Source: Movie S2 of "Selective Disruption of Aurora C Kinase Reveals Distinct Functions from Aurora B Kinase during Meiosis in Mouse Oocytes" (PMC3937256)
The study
The authors inject fully grown mouse oocytes with cRNA for altered forms of Aurora C kinase (AURKC), mature them in culture, and ask what AURKC does in meiosis and how this compares with the closely related Aurora B kinase.

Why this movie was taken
It shows a living oocyte expressing AURKC-LA, in which the gatekeeper leucine 93 of the ATP-binding pocket is changed to alanine, a mutant designed to interfere with AURKC. A separate movie shows a control oocyte. Histone H2B-mCherry (red) marks the chromosomes; the grey image is bright field. Single panel, one oocyte in view, 20× objective, 37°C. One frame every 20 min; the printed clock (h:min) runs from 02:20 to 15:40. The caption says imaging began at pro-metaphase I; the event taken as time zero is not stated. Scale bar 50 µm.

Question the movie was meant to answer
How are the chromosomes arranged over time during meiotic maturation in an oocyte expressing AURKC-LA?

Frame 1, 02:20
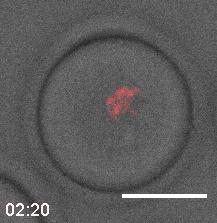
This is a fully grown mouse oocyte resuming meiosis I, a single cell about 90 µm across enclosed in its zona pellucida. Once the nuclear envelope breaks down, its 20 bivalents, each a pair of homologues held together by crossovers and cohesin, are gathered by a spindle that assembles from many acentriolar microtubule-organising centres. In normal oocytes, kinetochores make and lose many faulty attachments over several hours before the bivalents align. The spindle then moves to the cortex, homologues separate, and one set leaves in a small polar body. Aurora kinases in the chromosomal passenger complex help by phosphorylating kinetochore proteins, which releases wrongly attached microtubules. AURKC-LA, altered in its ATP pocket, is meant to interfere with that work, so the movie tests whether the bivalents can still align and segregate.

The oocyte is now in prometaphase I. H2B-mCherry shows condensed chromatin in an irregular, curved cluster roughly 20 µm wide, with fainter patches to one side and no metaphase plate. The cluster lies near the cell centre, and no polar body is visible. This disorder is expected so early, so it cannot yet be attributed to the mutant. The spindle is unlabelled, so attachments must be inferred from chromosome positions.

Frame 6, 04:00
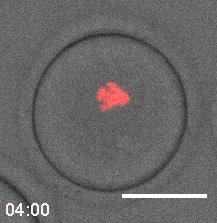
The bivalents have drawn together but have not aligned. Over the first hour the open arc of H2B-mCherry closed into a compact mass. This probably reflects microtubules growing around the chromatin and motors pulling the chromosomes onto a young spindle. In normal oocytes chromosomes pass through a belt around the forming spindle, and the earlier arc could have been part of one.

From about 03:40 the mass opened again on one side into a fan, with lobes spreading from a dense apex, and it keeps that shape at 04:00. Some bivalents may be held toward one pole or a poorly separated spindle, but a tilted plane of view could look similar. The brighter signal mostly follows focus, so it does not show added condensation.

The chromatin stays slightly off-centre, without clear travel to the cortex. Lack of a plate is still compatible with normal prometaphase, so a defect in AURKC-dependent attachment correction remains unproven.

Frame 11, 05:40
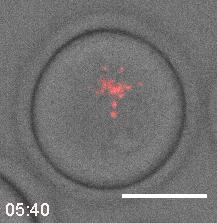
The spindle has probably become bipolar and longer, pulling the bivalents into order along its axis without aligning them all. The compact mass loosened into lobes by 04:40, then scattered by 05:00 as separate H2B-mCherry bodies moved out. At 05:20 most chromatin formed a rough bar about 20 µm wide, the first hint of a plate. Smaller bodies lie on both sides of it, spanning almost 30 µm, about the length of a mouse meiosis I spindle. Outliers on both sides weaken my earlier suggestion of a poorly separated spindle.

By 05:40 the bar looks looser, though focus may contribute, and the two bodies nearest the cell centre have stayed out since 05:00. They may be bivalents with both kinetochores tied to one pole, which Aurora activity would normally help release, or prematurely separated homologues; this resolution cannot distinguish them. The central group persists and no polar body has formed, so this does not look like anaphase. Normal prometaphase also has stragglers, so persistence is the test.

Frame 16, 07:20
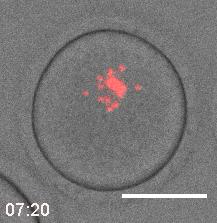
The oocyte is sorting its bivalents into two populations, a coherent central group and a persistent set of stragglers, so congression is partial rather than simply late. The H2B-mCherry bar was clearest at 06:00, contracted by 06:40 into a blunt mass, and is now an oblique bar about 17 µm long. The bar's tilt suggests the spindle turned or its chromosomes rearranged. Eight or more bodies remain outside it, including some toward the cell centre since 05:00. Focus changes which are sharp, but not the overall pattern.

Stragglers now lie beside the bar and beyond its ends, so my earlier reading of outliers strung along one bipolar axis was too simple. Some may sit near poles, others at the spindle surface or on a misshapen spindle. In the control oocyte, whose printed clock starts at the same 02:20, stragglers had joined a single plate by 05:20 and stayed in it through 07:20. Against that one control, outliers lasting more than two hours look abnormal and fit poor correction of kinetochore attachments when AURKC is disturbed. With no segregation, polar body or clear cortical travel, the oocyte has not visibly entered anaphase.

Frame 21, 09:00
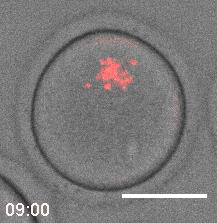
The oocyte is moving its whole chromosome group toward the nearest cortex although the bivalents remain unaligned. The main H2B-mCherry mass advanced about 7-8 µm over 100 minutes, leaving its centre roughly 24 µm from the cell edge. Most outliers shifted the same way, so the spindle is probably carrying them. A clear body in the cytoplasm on the far side of the cell drifted the opposite way, which argues against rotation of the whole oocyte. In normal mouse oocytes this migration depends on actin filaments rather than microtubules (PMC6959240). Its occurrence here suggests that positioning can proceed without complete alignment.

Congression has not advanced with it. The oblique bar held until about 08:00, rounded up by 08:40, and is now a lobed cluster. The inner stragglers drew closer, and one outlier apparently joined a side lobe, so some attachments may still change. Two bodies on opposite sides have stayed out throughout. Losing the bar suggests an unstable plate, consistent with weak error correction, although a turned spindle could contribute. No separation into two sets or polar body is visible; checkpoint signalling may be delaying anaphase.

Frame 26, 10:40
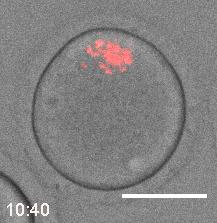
The oocyte has carried its unaligned chromosomes close to the cortex. The main H2B-mCherry mass advanced another 10 µm or so, slightly faster than before, putting its centre roughly 15 µm from the cell edge and its nearest bodies about 6 µm from it. The clear body on the far side kept moving the other way, by about 8 µm, so the spindle is probably migrating through the cytoplasm rather than turning with the whole cell. In normal oocytes, chromatin nearing the cortex activates Arp2/3 there, and the resulting cytoplasmic streaming speeds the approach (PMC6959240); the gain here is too small to identify that phase.

Congression still fails to hold. The cluster kept changing shape, and at 10:20 it resolved into a bar with a smaller group on the side toward the cell centre. That gap did not widen; by 10:40 it was a broad mass with scattered bodies, so this was not sustained anaphase separation. One long-standing outlier was last distinct at 10:00 and may have merged with the mass, whereas the opposite one remains apart. Some attachments probably still turn over without settling into stable biorientation, consistent with disturbed AURKC-dependent correction. The cortex bows out by about 2 µm above the chromatin, but no polar body has formed.

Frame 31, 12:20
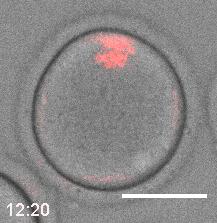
The oocyte has parked its chromosomes beneath the cortex and gathered them together without forming a stable plate. The main H2B-mCherry mass stayed about 15-17 µm from the cell edge through 12:00, so the steady migration has stopped, probably because the spindle has reached its cortical site. The bivalents kept rearranging. A body stood apart on the outer flank at 11:20, but by 12:00 most chromatin had collected into one lobed mass about 20 µm wide, with an arm toward the cortex. The last long-standing outlier is no longer distinct after 11:00; if it joined the mass rather than leaving focus, its attachment was not permanently locked.

At 12:20 the chromatin forms two groups about 11 µm apart, still touching on one side, the outer close beneath the membrane. This could be the start of homologue separation, but the outer group is blurred by the same focus change that puts a haze around the cell edge. Without a clear gap or polar body, anaphase remains only a possibility.

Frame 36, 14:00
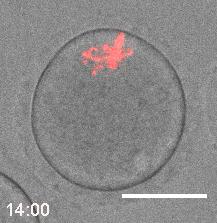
The oocyte is losing what order its chromosomes had, rather than segregating them. The two groups at 12:20 were not the start of a completed anaphase: by 12:40 they formed one lobed mass, which tightened by 13:20 to about 20 µm across with a few bodies trailing on the side toward the cell centre. It then opened quickly. By 14:00 the H2B-mCherry chromatin is a branched, open array about 30 µm wide, with one arm almost touching the membrane and bodies spread on both flanks.

Sharper focus exposes some of this detail, but the loosening began in the hazier view at 13:40. Kinetochores are probably still pulled in several directions on a disorganised spindle. A failed anaphase, with chromosomes stretched or released unevenly, is also possible; H2B alone cannot show cohesin loss or checkpoint state. The chromatin remains subcortical and no polar body forms, so reaching the cortex has not been enough for division.

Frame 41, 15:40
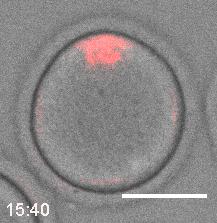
The oocyte has drawn its scattered bivalents back together beneath the cortex, but still has not aligned or divided them. The open array seen at 14:00 kept outlying bodies until 14:40, then gathered into a blocky H2B-mCherry mass about 24 µm wide by 15:20, with a gap inside and no distinct stragglers. The loosening I described as lost order was therefore reversible, which makes a failed anaphase less likely. Microtubules are probably still moving the chromosomes as attachments form and break without stable biorientation.

At 15:40 the chromatin looks like a wide cap along the membrane, but it resembled this in the similarly hazy view at 15:00, so it does not show two segregating sets.

After more than 13 hours of imaging there is no lasting plate, clear separation or polar body. The control oocyte held a compact plate from 05:20 to at least 07:40, so the missing plate is abnormal and fits weakened AURKC-dependent attachment correction. The control film ends at 08:20 before any division, so it cannot show how late the polar body is; sustained checkpoint signalling remains a guess. Other work finds that AURKC-LA leaves AURKB active (PMC4542505), although this movie cannot show that itself.

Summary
In meiosis I, the oocyte must attach homologous kinetochores to opposite spindle poles, align its 20 bivalents, move the spindle to the cortex and expel one chromosome set in a polar body. Aurora kinases help by releasing faulty microtubule attachments.

This oocyte gathered its bivalents but never held them in a plate. H2B-mCherry marked a curved cluster at 02:20, which compacted and then opened into a fan by 04:00. From 05:00 separate bodies scattered; a rough bar formed at 05:20 and was clearest at 06:00, always with stragglers. The bar broke up after 08:00. Meanwhile the chromosomes moved about 18 µm toward the cortex between 07:20 and 10:40, probably carried by the spindle, and stayed there. Two touching groups at 12:20 merged again by 12:40, the chromatin spread widely at 14:00, and it regathered by 15:20. By 15:40 no lasting segregation or polar body had appeared. Unstable attachments probably explain this, but the spindle was not labelled.

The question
In this oocyte, the chromosomes stay misaligned throughout: they cluster, form a partial bar, disperse and regather, reaching the cortex without a stable metaphase plate or completed anaphase. The frames at 05:40, 07:20, 09:00 and 14:00 show the failure best, and 05:20 and 06:00 show the nearest approach to a plate. The control oocyte (Movie S1) also scatters its bivalents at first, but gathers them into one compact plate by 05:20 and keeps it to at least 07:40. The two groups at 12:20 are ambiguous alone, but their merging argues against completed segregation. In the hazy view at 15:40, fine arrangement is unclear.

The movie answers the descriptive question clearly for this oocyte, and the contrast with the control fits a role for AURKC in alignment. It remains one oocyte against one, and the outcome varies: in Movie S3 an oocyte expressing AURKC-LA-GFP forms a bar-shaped plate, separates its chromosomes and makes a polar body. Other work reports that AURKC-LA does not inhibit AURKB but raises incorrect kinetochore attachments (PMC4542505), which supports blaming AURKC; the movie alone cannot separate the two kinases.

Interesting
1. The oocyte moved its chromosomes to the cortex at about 5 µm per hour while they were unaligned. Positioning may therefore not need complete alignment. I am confident of the movement, since a clear body across the cell moved the opposite way and whole-cell rotation would not do that. I am less sure of the force; in normal oocytes FMN2- and Arp2/3-nucleated actin provides it (PMC6959240). Labelling the spindle and F-actin, with and without actin inhibitors, would test this.

2. The chromatin spread to about 30 µm by 14:00, then regathered. Bivalents may be repeatedly losing and regaining attachments; a spindle that turns or changes shape could look similar. My confidence is moderate, because focus varied. Three-dimensional imaging of kinetochores and microtubules at shorter intervals, plus cold-stable attachment assays, could distinguish these.

3. The oocyte made no polar body despite hours of subcortical chromatin. Sustained checkpoint signalling could explain this; BUB1 localisation is unchanged with AURKC-LA, and oocytes lacking AURKC often misalign chromosomes and arrest in meiosis I (PMC4542505). Slow maturation or damage from imaging could also explain it, and the control ends too early to exclude them. In Movie S5 one of two AURKC-LA-GFP oocytes, the one expressing less, also makes no polar body, so expression level alone does not predict arrest. Measuring MAD2 at kinetochores and securin or cyclin B1 destruction, then inhibiting MPS1, would test whether anaphase is being held back.

